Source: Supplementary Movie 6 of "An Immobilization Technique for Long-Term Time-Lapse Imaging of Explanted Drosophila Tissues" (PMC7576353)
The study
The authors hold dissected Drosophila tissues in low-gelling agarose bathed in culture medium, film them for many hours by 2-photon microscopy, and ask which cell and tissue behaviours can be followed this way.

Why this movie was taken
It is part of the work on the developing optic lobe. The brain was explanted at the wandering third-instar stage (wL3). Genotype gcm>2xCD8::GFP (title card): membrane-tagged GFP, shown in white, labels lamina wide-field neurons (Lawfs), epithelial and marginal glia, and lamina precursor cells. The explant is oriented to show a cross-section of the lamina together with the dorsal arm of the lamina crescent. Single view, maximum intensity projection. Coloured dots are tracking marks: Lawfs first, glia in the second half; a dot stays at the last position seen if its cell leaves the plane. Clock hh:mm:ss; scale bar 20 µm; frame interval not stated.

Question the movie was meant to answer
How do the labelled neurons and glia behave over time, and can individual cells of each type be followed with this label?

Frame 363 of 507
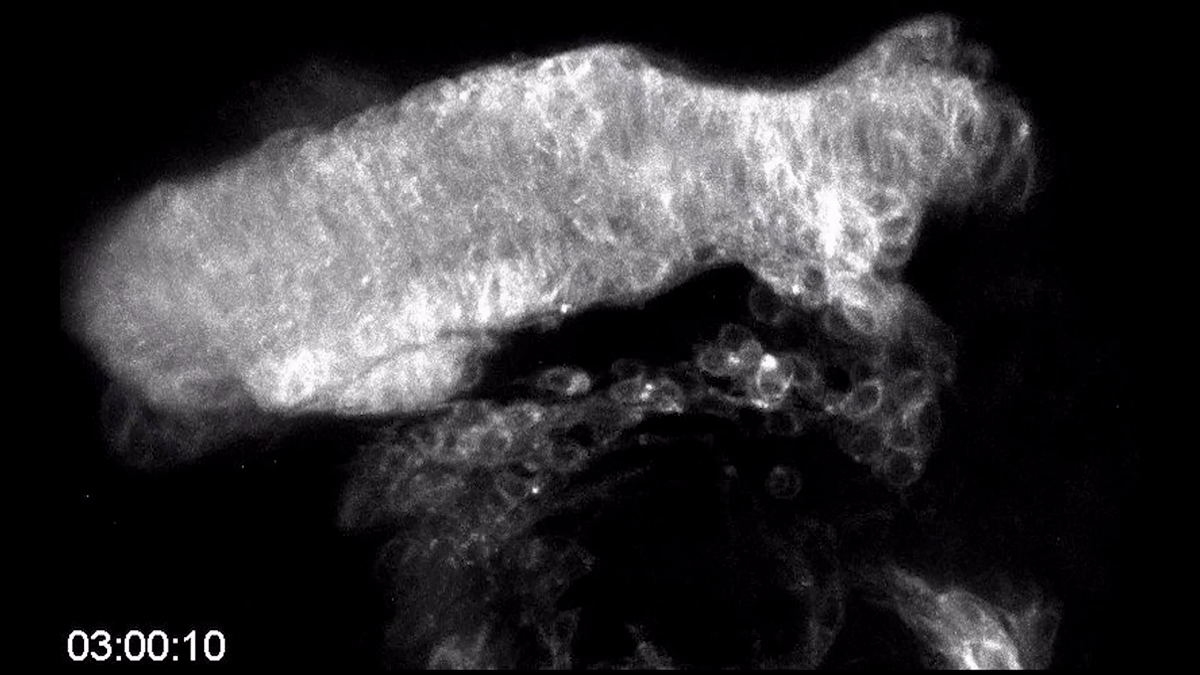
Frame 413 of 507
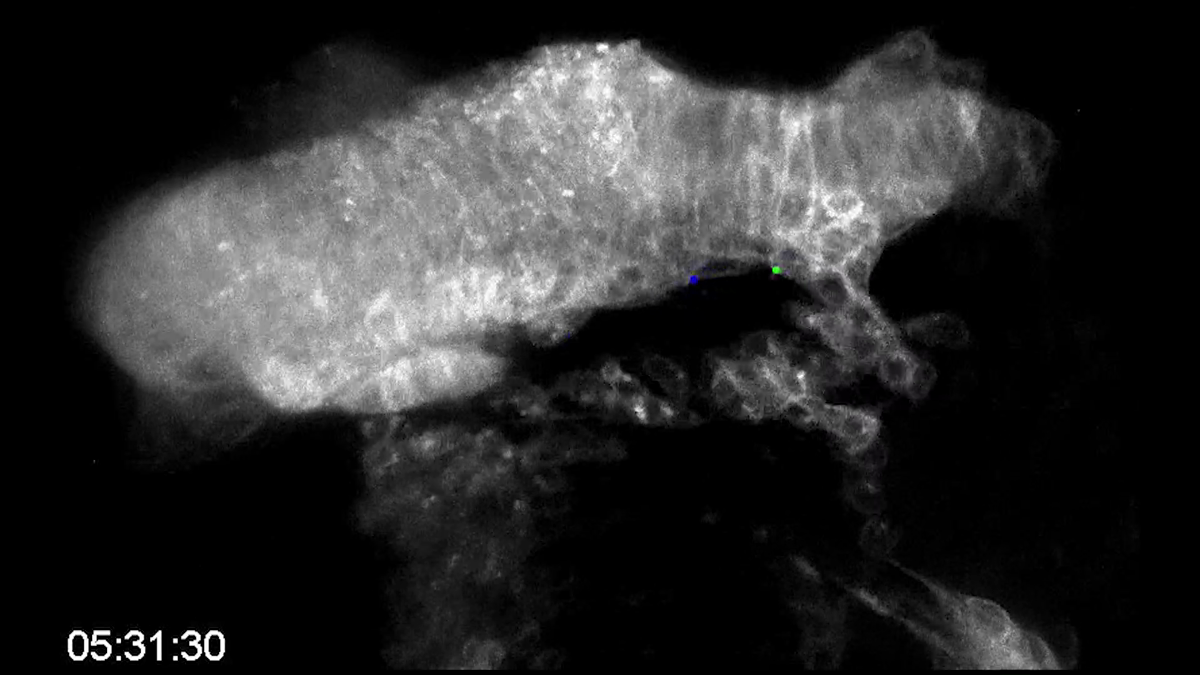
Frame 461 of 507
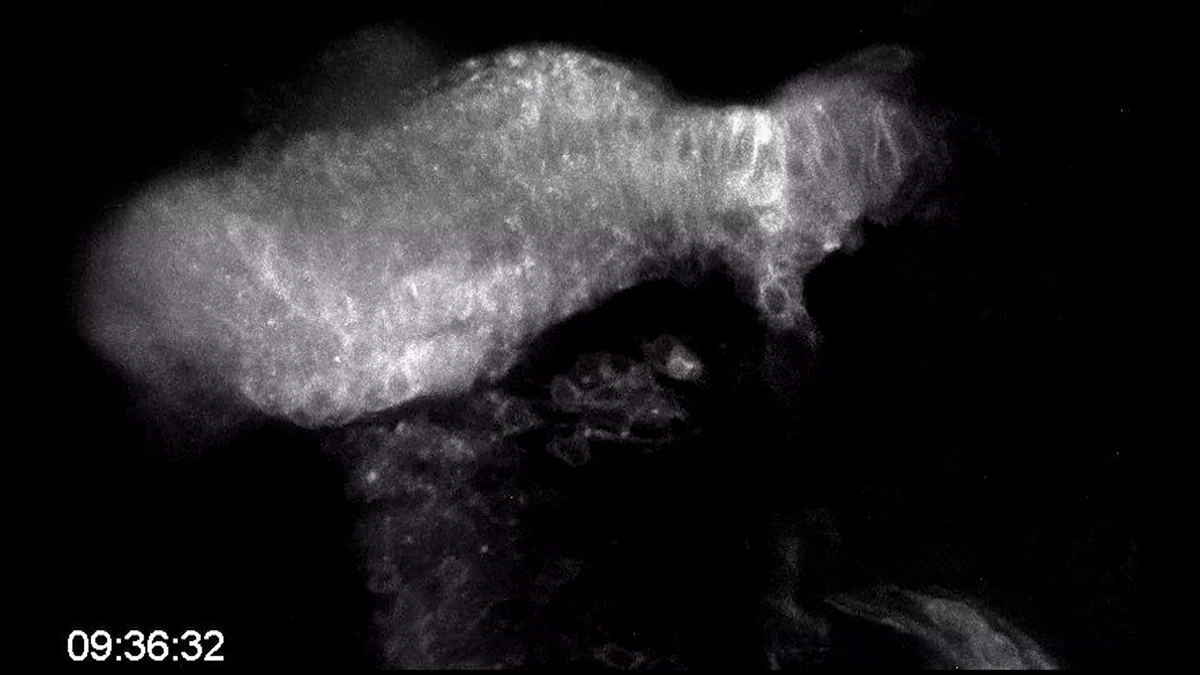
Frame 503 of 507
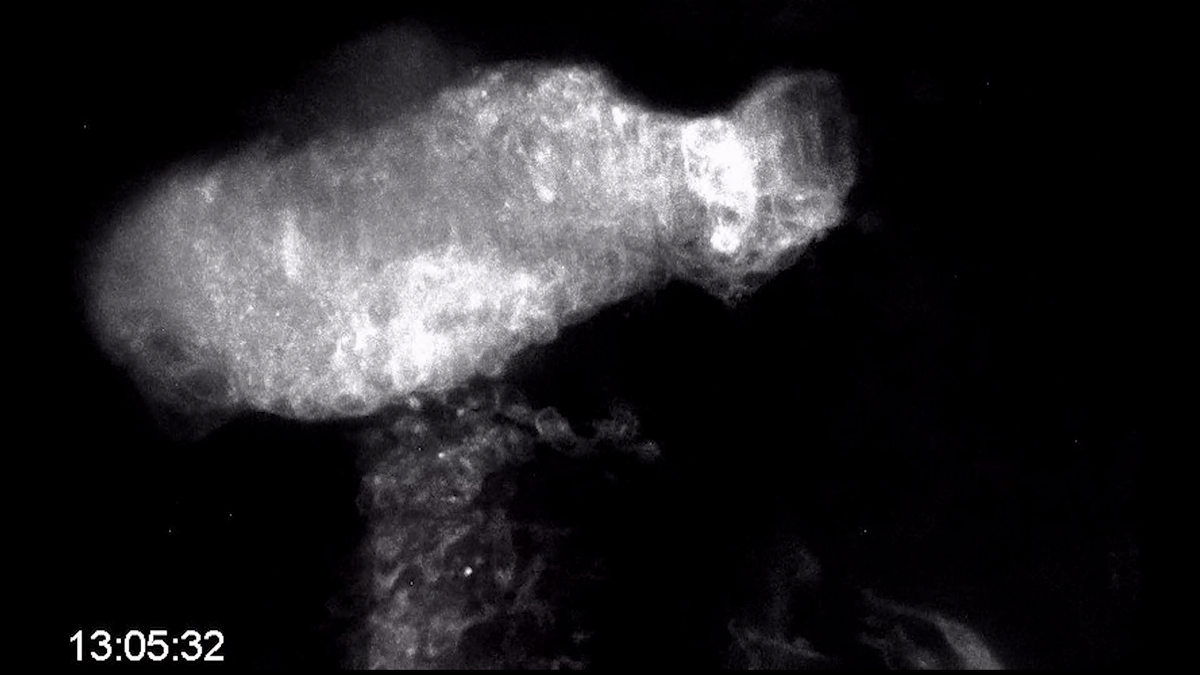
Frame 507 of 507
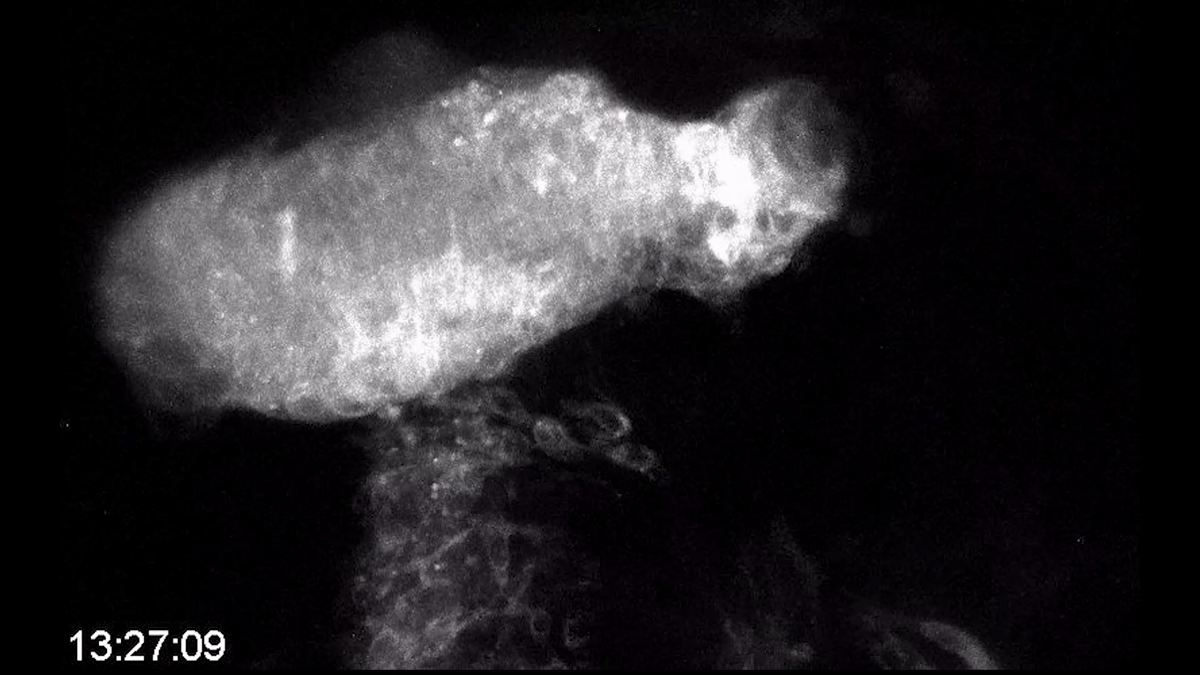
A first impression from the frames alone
The dorsal domain pinches into a rounded bulb while strongly labelled cells pile up at its closing exit. Seen: the domain shortens toward the far lamina, whose far end barely moves. The brightest cells change from a cluster at the inner border to a narrow column spanning most of the domain's thickness (about 09:00 to 10:30), then to a dense mass above a blunt cone (11:24 to 13:27). Very few cells lie beyond the neck by then. Inference: exit fails before supply does, so cells jam. Alternatively, active constriction or folding at the waist both closes the exit and crowds the cells. A normal end to Lawf production would more simply predict a thinning pool, not a denser one. Rotation of the explant, rising gcm expression or overlap in the projection could produce the same picture.

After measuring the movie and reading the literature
Fly brain precursor domain shortens; jam not shown
In one cultured fly brain, the tissue that supplies migrating neurons and glia becomes shorter and rounder over 13 hours and looks relatively brighter at its inner border, but the neighbouring tissue shortens at a similar rate and no cell was shown to be trapped.

The dorsal glial precursor domain supplies lamina wide-field neurons (Lawfs), which leave through a neck at its inner border. The first reader saw this domain pinch into a bulb while bright cells jammed at a closing exit.

Untested first: the file is a maximum projection of one explant. Depth, three-dimensional cell number and matched uncultured brains are out of reach, so neither a jam nor a tilt can be proved.

Seen, in 1 of 1 domain: after about 5 h the tip retreats by roughly 180 px and projected domain area falls by about 40%. The waist narrows from about 165 px to 142 at 8-9 h and 115-127 after 12 h. The bright cells change from cluster to column to mass.

The change is not confined to the domain. Between 5.3 and 13.5 h, shortening is 5.4% per hour in the near lamina and 5.6% in the domain, with no detectable extra at the waist; the far lamina shortens at 2.0%. Intervals for domain and waist are wide. The lamina beside the waist thins too. Tilt, curling or true contraction of the dorsal arm would each give this. The tract below does not share the shift, so it is not rigid in-plane motion. Rising bulb brightness and the weaker far-lamina shortening speak against simple sinking or uniform foreshortening.

The pile-up is relative. Waist brightness against lamina rises to 1.5, while the lamina reference falls; on the display scale the late bright area returns to, or below, its starting size. Early frames are clipped, and the Methods name bleach correction. Brightness is not a cell count.

Timing is divided. Signal beyond the neck falls by about a quarter by 5-6 h with the waist nearly unchanged. The steep loss at 6-9 h coincides with the first narrowing, which favours closure, yet about 80% is gone when the waist has lost about 15%. Neck-foot cells turn dim and blurred, and dim cells still protrude until about 11.5 h.

In Movie 7, 0 of 2 domains close over about 14 h, in one brain with another label, temperature and view. Movies 4 and 5 do not show the domain.

The paper does not mention the change; Figure 3 and Supplementary Figure 1 do not show it. The nearest opened result is pupal depletion of the optic lobe neuroepithelium. The primary Lawf papers were not accessible.

Conclusion: a real projected shortening and moderate waist narrowing in one explant. The jam and its cause are inference.

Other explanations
1. Exit tapers as part of normal end of production, with remodelling (about 15%). FOR: beyond-neck signal falls by about a quarter by 5-6 h, while the waist is nearly unchanged; after about 8 h the stream's tail moves on without replacement. A remaining bright pool does not contradict this. AGAINST: no birth counts, no staged brains.
2. Constriction or folding closes the exit and jams cells (about 15%). FOR: the steepest loss beyond the neck (6-9 h) coincides with the first narrowing (159 to 142 px) and with the relative brightening. This timing goes against my first reading that outflow clearly fell before the waist narrowed. AGAINST: about 80% of the signal is gone by 8-9 h, when the waist has lost only about 15%; no detectable extra shortening at the waist, though the interval is wide; dim cells still protrude from the neck tip until about 11.5 h.
3. Explant deterioration (about 10%). FOR: bright puncta along the upper lamina edge, a sign of dying samples in the supplement. AGAINST: cells still move; puncta not counted.
4. Display scaling alone: rejected for shape, contributes to brightness.

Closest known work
PMC11262793 (Nguyen and Cheng 2024, passages opened) is the nearest opened apart from the source: optic lobe neuroepithelium and medulla neuroblasts are depleted between 12 and 30 h after pupariation. Same: end of production in the outer proliferation centre. Different: medulla region, fixed brains, later stage, no shape change of the glial precursor domain or exit. What is left as new is only the live projected shortening and waist narrowing.
PMC7576353 (source, opened): same movie, does not report it.
PMC5936066 (opened by keyword): no passage on rotation, crescent, lamina furrow, compaction or reorganisation.
PMC4958324 (search abstract only): migratory progenitors from another neuroepithelium.
Chen et al. 2016 and Suzuki et al. 2016, the primary Lawf papers, did not come up and were not read, so absence from print is provisional.

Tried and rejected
Replay or splice as cause: duplicate removed, trend remains. Threshold choice for the waist: rejected at five thresholds. Rigid in-plane motion: rejected, far end and tract do not move with the dorsal end. Fixed-threshold fading as cause of emptying: rejected at three lamina-relative thresholds. Extra shortening at the waist: not detected, wide interval. Long-range template tracking: unreliable in dense lamina (match about 0.5). Bulb contrast as a depth test: inconclusive. Bright area at 1.45 x lamina: unusable early because of clipping. My earlier statement that outflow falls before the waist narrows was too strong and is narrowed; "artefact" is withdrawn as a label because tilt was not demonstrated. Scale bar not found in four frames.

